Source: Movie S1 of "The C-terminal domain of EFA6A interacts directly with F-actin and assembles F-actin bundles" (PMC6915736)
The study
The authors ask how the C-terminal domain of EFA6A (EFA6-Ct), an exchange factor for the small G protein Arf6, affects actin filaments, using purified proteins and, separately, cultured cells.

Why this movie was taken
It is the control without EFA6-Ct, labelled "Actin alone", for comparison with a movie made with EFA6-Ct. There are no cells. Purified actin (rabbit muscle; typically 1.5 µM, 5% Alexa488-labelled and 5% biotin-labelled) is in a flow chamber in polymerization buffer with ATP and methylcellulose. Biotin and streptavidin hold the filaments near the coverslip. Imaging is by TIRF microscopy (60x objective, 473 nm laser), which shows fluorescent actin close to the glass as white on black. Single panel, 97 frames; the printed clock runs from 0 to 960 s, about 10 s per frame. The length of the scale bar is not stated in the text available. Fixed arrowheads labelled 1i, 1f, 2i and 2f refer to filaments 1 and 2; the text does not explain "i" and "f".

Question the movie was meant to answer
How do individual actin filaments behave over time when no EFA6-Ct is present?

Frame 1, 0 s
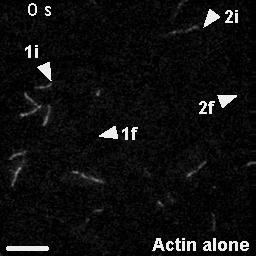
Purified actin is assembling itself here, with no cell and no regulators. ATP-actin monomers first have to form a nucleus of about three subunits, an unstable and therefore slow step. After that, filaments elongate readily, and from other work the barbed end is known to add subunits several times faster than the pointed end. At the typical 1.5 µM, monomer is well above the barbed-end critical concentration of roughly 0.1 µM, so net growth is expected. Streptavidin grips some biotinylated subunits and methylcellulose crowds filaments toward the glass, where TIRF excites their Alexa488 label. This control sets the baseline for nucleation, elongation rate and filament stability against which any EFA6-Ct effect will be judged.

At clock zero the reaction is already past its first nucleation events but still early: a dozen or so short, separate filaments lie on the surface, with little polymer between them. Their differing lengths suggest they did not all start together, though the faint or short ones may be partly outside the evanescent field. Two filaments meet in a V, probably by chance contact, since no branching factor is listed. Arrowheads 1i and 2i mark ends of short filaments, while 1f and 2f point to spots with no filament yet, so "i" and "f" may mean initial and final tip positions.

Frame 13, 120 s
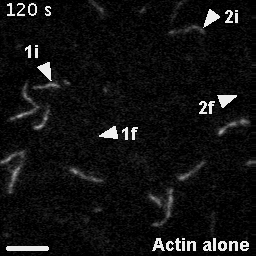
The filaments are elongating, mostly from one end each, as expected if subunits add mainly at the barbed end. Filament 1 has pushed about a fifth of a scale bar past 1i while its other end stayed almost in place, and filament 2 has grown about half as much past 2i into a bend. This supports reading "i" as the initial tip. Both arms of the V lengthen at their outer ends, and the faster tips advance about a quarter of the scale bar. The filament below 1f is the exception: both its ends are visible and neither advances, so its barbed end may be hindered. Newly added stretches curve, probably through thermal bending where the polymer is not yet tethered. A spot appears beyond filament 1 from about 100 s, but it lies off that filament's line and apart from its tip, so it is probably another filament touching down.

Two filaments, one near 2f and one in the lower centre, appear already long by 40 s. Given how little the others grew, they most likely formed in solution and then settled on the surface, so filament count here does not report nucleation alone. The one near 2f then lengthens at the end facing the edge of the field.

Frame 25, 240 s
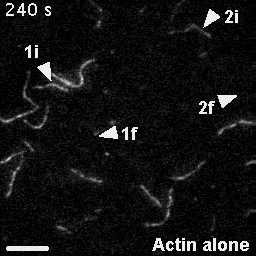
The filaments keep elongating steadily at one end, as expected while free ATP-actin remains plentiful. Both arms of the V, the hooked filament below it and several others add roughly a quarter of a scale bar. That is close to the previous interval, so monomer is probably not yet limiting. The opposite ends stay nearly fixed, supporting barbed-end-dominated growth; in other single-filament work the pointed end often sits in a non-elongating state (PMC4375888). Filament 1 advances nearly as far and filament 2 a little less. The filament near 2f has now grown out of the field at its outer end, by about 160 s, so the fixed end that remains in view is probably its pointed end. The filament below 1f still does not lengthen at either end.

A different process produces the S-shaped filament beside filament 1. Starting from the spot near filament 1's tip, most of its length appears between 120 and 180 s, far too fast for elongation at its neighbours' rate, and then it changes little. It most likely formed in solution and settled progressively into the evanescent field. A few other short filaments also appear; whether they landed or nucleated locally is unclear.

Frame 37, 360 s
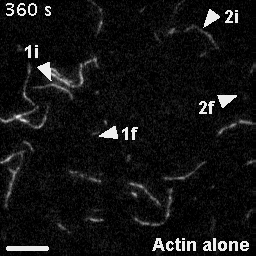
The filaments are still elongating mainly from one end each, so ATP-actin remains well above the barbed-end critical concentration. Most active tips add about a fifth to a third of a scale bar, close to the earlier pace. Filament 2 has sped up to a third, and filament 1's tip has turned toward 1f, which fits "f" as the final tip. The filament below 1f still does not lengthen, perhaps because its barbed end is capped by damaged actin or held by the surface.

Filaments now begin to meet. The hooked filament's tip reaches the lower arm of the V by about 300 s. Within 20 s a short second filament shows at that contact, at first lying at an angle inside the hook and then, by about 350 s, alongside the hook's growing end, which brightens. It appears too fast for one tip, so it probably landed, and methylcellulose crowding may help hold the two together. Another short filament shows across one end of the S-shaped filament, and the other end of that filament looks doubled. A Y near the lower-left filament most likely reflects overlap too, since no branching factor is listed; brightness at such contacts probably means superimposed filaments.

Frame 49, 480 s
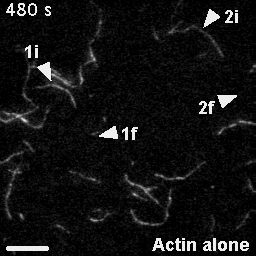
Elongation continues, still mainly at one end of each filament, so the ATP-actin pool is not obviously exhausted. Filaments 1 and 2 each gain about a fifth of a scale bar and curve toward their "f" arrowheads; filament 2 is slower than before, but several neighbours add a fifth to a third, so this is not clear depletion. The filament below 1f still does not lengthen.

The hooked filament's tip grows on across the lower arm of the V, making an X from about 400 s. It keeps its earlier pace through the crossing, so contact did not block subunit addition. Near the top, the gap to the S-shaped filament closes by about 460 s from both sides: the tip of the upper filament grows down while the short filament lying across the end of the S grows up. Each covers roughly a fifth of a scale bar, the usual pace, so tip growth alone accounts for this link.

A side arm in the lower-centre cluster appears by 460 s, and new short filaments appear elsewhere. With no branching factor listed, overlap, local nucleation and landing remain likelier than branching.

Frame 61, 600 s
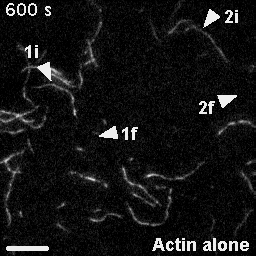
The filaments keep adding subunits mainly at one end, so the ATP-actin pool still supports net growth. Filaments 1 and 2 each gain about a fifth of a scale bar, as before, and several neighbours add similar lengths.

The filament below 1f, which has not lengthened, gains a companion. From about 500 s a much brighter strand shows over its middle, and one end of this strand then advances along it while the other end stays put. This is probably a second filament that nucleated or landed there and elongates alongside the first. A separate bright piece appears just beyond the old filament's end from about 560 s.

Preformed polymer is also still arriving. A filament more than half a scale bar long appears below the X between 540 and 560 s, far too quickly for tip growth, so it probably landed from solution.

In the lower-centre cluster, the side arm separates from its partner by 540 s and lies as a separate short piece, which strengthens overlap over branching. Beside the X, the doubled end of the hooked filament begins to part by about 590 s: the bright short filament swings inward while the hook's own dimmer shaft stays continuous. Overlapping filaments shifting apart fit this better than breakage.

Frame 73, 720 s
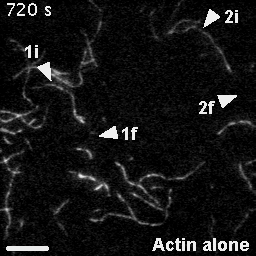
Net assembly continues without a clear slowdown, so monomer depletion gains no support. Filaments 1 and 2 each advance about a quarter of a scale bar, and several lower-centre filaments gain up to a third from one end while their other ends stay put. A short filament below 1f more than doubles by adding and curving at one end. The bright strand on the non-growing filament below it also lengthens at one end by about a fifth, so subunit addition continues beside a filament that adds none.

Growth increasingly brings filaments into contact: the short wavy filament near the bottom reaches the U-shaped one, and another tip meets the lower-centre cluster. Such meetings could pass for branching. A side arm appears around 640 s, not on the bright strand itself but on the separate short piece just beyond it, then lengthens at about the usual pace. With no branching factor listed, a second filament landing or nucleating across this piece is likelier. Filament 1's thickened, forked tip may likewise be overlap or a landed fragment. Beside the X, the short filament that had lain along the hook now sits apart as a free piece.

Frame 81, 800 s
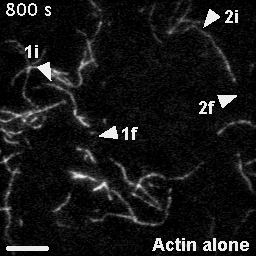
The filaments are still elongating at one end: filament 2 gains about a quarter of a scale bar toward 2f in only 80 s, its fastest stretch so far, and filament 1 gains about a seventh toward 1f. Other tips lengthen and curve, and the bright strand has advanced along most of the non-growing filament below 1f. ATP-actin is therefore still above the barbed-end critical concentration, with no clear sign of depletion.

The main rearrangement is again too fast for tip growth. Next to the hooked filament, a straight stretch over half a scale bar long appears between 740 and 760 s, then barely extends. It overlies an older arm, so a preformed filament probably landed or an untethered one swung down; methylcellulose crowding could then align the two.

A lower-centre filament extends to the bright piece beside the filament below 1f, creating another branch-like contact. The short filament above shows a side arm by 790 s, too suddenly for ordinary branch growth, so landing or overlap is likelier. Simultaneous brightening across the field, probably optical, makes thickening alone weak evidence of bundling.

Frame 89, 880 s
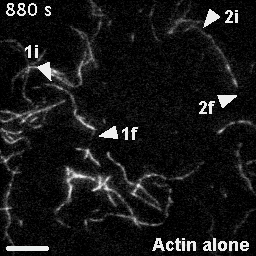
Filaments 1 and 2 still elongate toward their "f" arrowheads. Filament 2 gains only about an eighth of a scale bar after its fast previous stretch, but that is close to its pace earlier in the movie, and filament 1 gains nearly a fifth. A filament beyond 2f lengthens at one end. Tips that vary this independently argue against general ATP-actin depletion. The bright strand also grows past the end of the non-growing filament it had followed, which confirms that it is a filament in its own right.

In the lower-centre cluster, contacts increasingly make actin alone look like a network. A short filament grows slowly toward the bright strand below 1f until 840 s, then the remaining gap closes within about 10 s, too fast for tip growth. A loose end or another filament probably dropped to the glass there, and the join then brightens locally, consistent with overlap. Another arm appears by about 820 s, giving the junction at the other end a star shape. Crossing or landing again explains this better than branching, and methylcellulose crowding may keep the filaments together.

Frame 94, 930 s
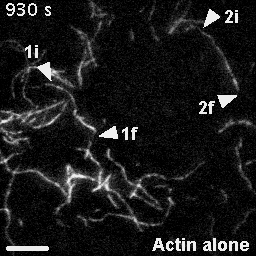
Preformed polymer settling onto the glass now outpaces tip growth in remodelling this field. A filament well over a scale bar long, absent at 900 s, shows faintly along most of its length at 910 s and then brightens, spanning from the filament at the far left to the lower-centre cluster. One tip could not add that much in 10 s, so it probably sank into the evanescent field, helped by methylcellulose. A curved filament below the hooked filament's straight stretch also extends too fast from 910 s, probably by the same route.

Tip growth continues too. Filament 2 gains about a tenth of a scale bar in 50 s, its average pace, so ATP-actin is still not limiting. Filament 1 advances less, under a twentieth. A faint speck that has long lain beside 1f now sits just ahead of its tip, and a new arm of the short filament below 1f rises toward it, leaving the link between them uncertain. The lower end of that short filament meets the star junction; landing may contribute to both.

The S-shaped filament loses its lowest bend: that stretch fades between 880 and 900 s and leaves a gap, while the segments on either side stay in place. It may have been severed there, perhaps by light damage, or lifted out of the evanescent field.

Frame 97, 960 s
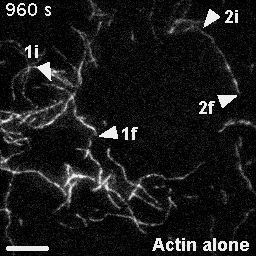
The free actin still supports elongation at the end of the control: filaments 1 and 2 each advance roughly a twentieth of a scale bar in 30 s and finish at 1f and 2f. That makes "f" as the final tip position convincing. Between their arrowheads both gained about 1.7 scale bars in 960 s, so the two growing ends worked at similar average rates, near a fifth of a scale bar per 100 s. Continued extension this late argues against monomer exhaustion. A small gap remains between filament 1's tip and the short filament below 1f.

Landing and movement still build contacts. The curved filament below the hooked filament closes the gap to filament 1 by 940 s, too fast for tip growth, and the contact then brightens, consistent with overlap. At the far left, a loose segment shifts to a new path by 950 s, probably between sparse tethers. A long, straight filament shows faintly beside the S-shaped filament only in the last frame, probably another arrival. Actin alone therefore grows steadily, and crowding and overlap suffice to produce its network-like appearance.

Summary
Purified ATP-actin elongates by adding subunits at filament ends, while streptavidin tethers and methylcellulose keep polymer near the glass. At 0 s a dozen or so short, separate filaments have already formed. Through 960 s most growing filaments extend from one end while the other stays nearly fixed, consistent with faster barbed-end assembly, although polarity was not labelled. Filaments 1 and 2 had each gained about 0.6 scale bar by 360 s, one by 600 s and about 1.7 by 960 s, ending at 1f and 2f. Their pace varied from one interval to the next, independently in the two filaments; filament 1 was slower after about 880 s, but no general slowdown appeared, so monomer was probably not limiting. Meanwhile, long stretches appeared too fast for tip growth (120-180, 540-560, 740-760 and 900-910 s), most likely polymer settling from solution. Growth, landing and overlap turned separate filaments into a crowded, network-like array on one side by 880-960 s, while much of the rest stayed sparse.

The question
Without EFA6-Ct, individual filaments mostly elongate steadily from one end, bend between tethers, and increasingly cross or lie together. Filaments 1 and 2 show this clearly at 0, 360, 600 and 960 s, with similar average rates of nearly a fifth of a scale bar per 100 s. Growing tips pass over other filaments without stopping, as the hooked filament does from about 400 s. The movie therefore answers well for tip elongation, but only partly for other behaviours. Landing prevents filament counts from reporting nucleation. Breakage is rare or absent: the apparent split of the hooked filament at 600 s was two overlapping filaments parting, and only the S-shaped filament's lost bend (880-900 s) could be severing, or lifting away. Overlap cannot be separated from bundling by brightness alone. Without a known scale bar, the rates cannot be converted to subunits per second. The movie with EFA6-Ct shows what this control lacks: from about 550 s a very bright, radiating mass, labelled "bundling", far brighter than any contact here.

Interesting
First, the filament below 1f does not lengthen between 0 and 500 s, although both ends are visible. A brighter strand then grows along it from one end, at the same rate as filaments 1 and 2, and passes its end by about 850-880 s. Monomer was thus available, so the old filament's barbed end may be capped, damaged or surface-trapped (moderate confidence). Polarity marking, two-colour elongation and varied tether density would test this.

Second, this side-by-side growth, and the contacts in the lower-centre cluster that persist and brighten by 880-960 s, occur without any listed crosslinker. Methylcellulose alone bundles actin at 0.2% or more in other work (PMC2443286), at a higher actin concentration than here; free streptavidin could bridge biotinylated filaments, and simple overlap is also possible (low confidence about which). Lowering methylcellulose, or omitting biotin-actin or streptavidin, would separate these.

Third, a filament over a scale bar long appears between 900 and 910 s. Landing is very likely, implying substantial assembly outside the evanescent field (fairly confident). Alternating TIRF with deeper epifluorescence could catch filaments before they settle.

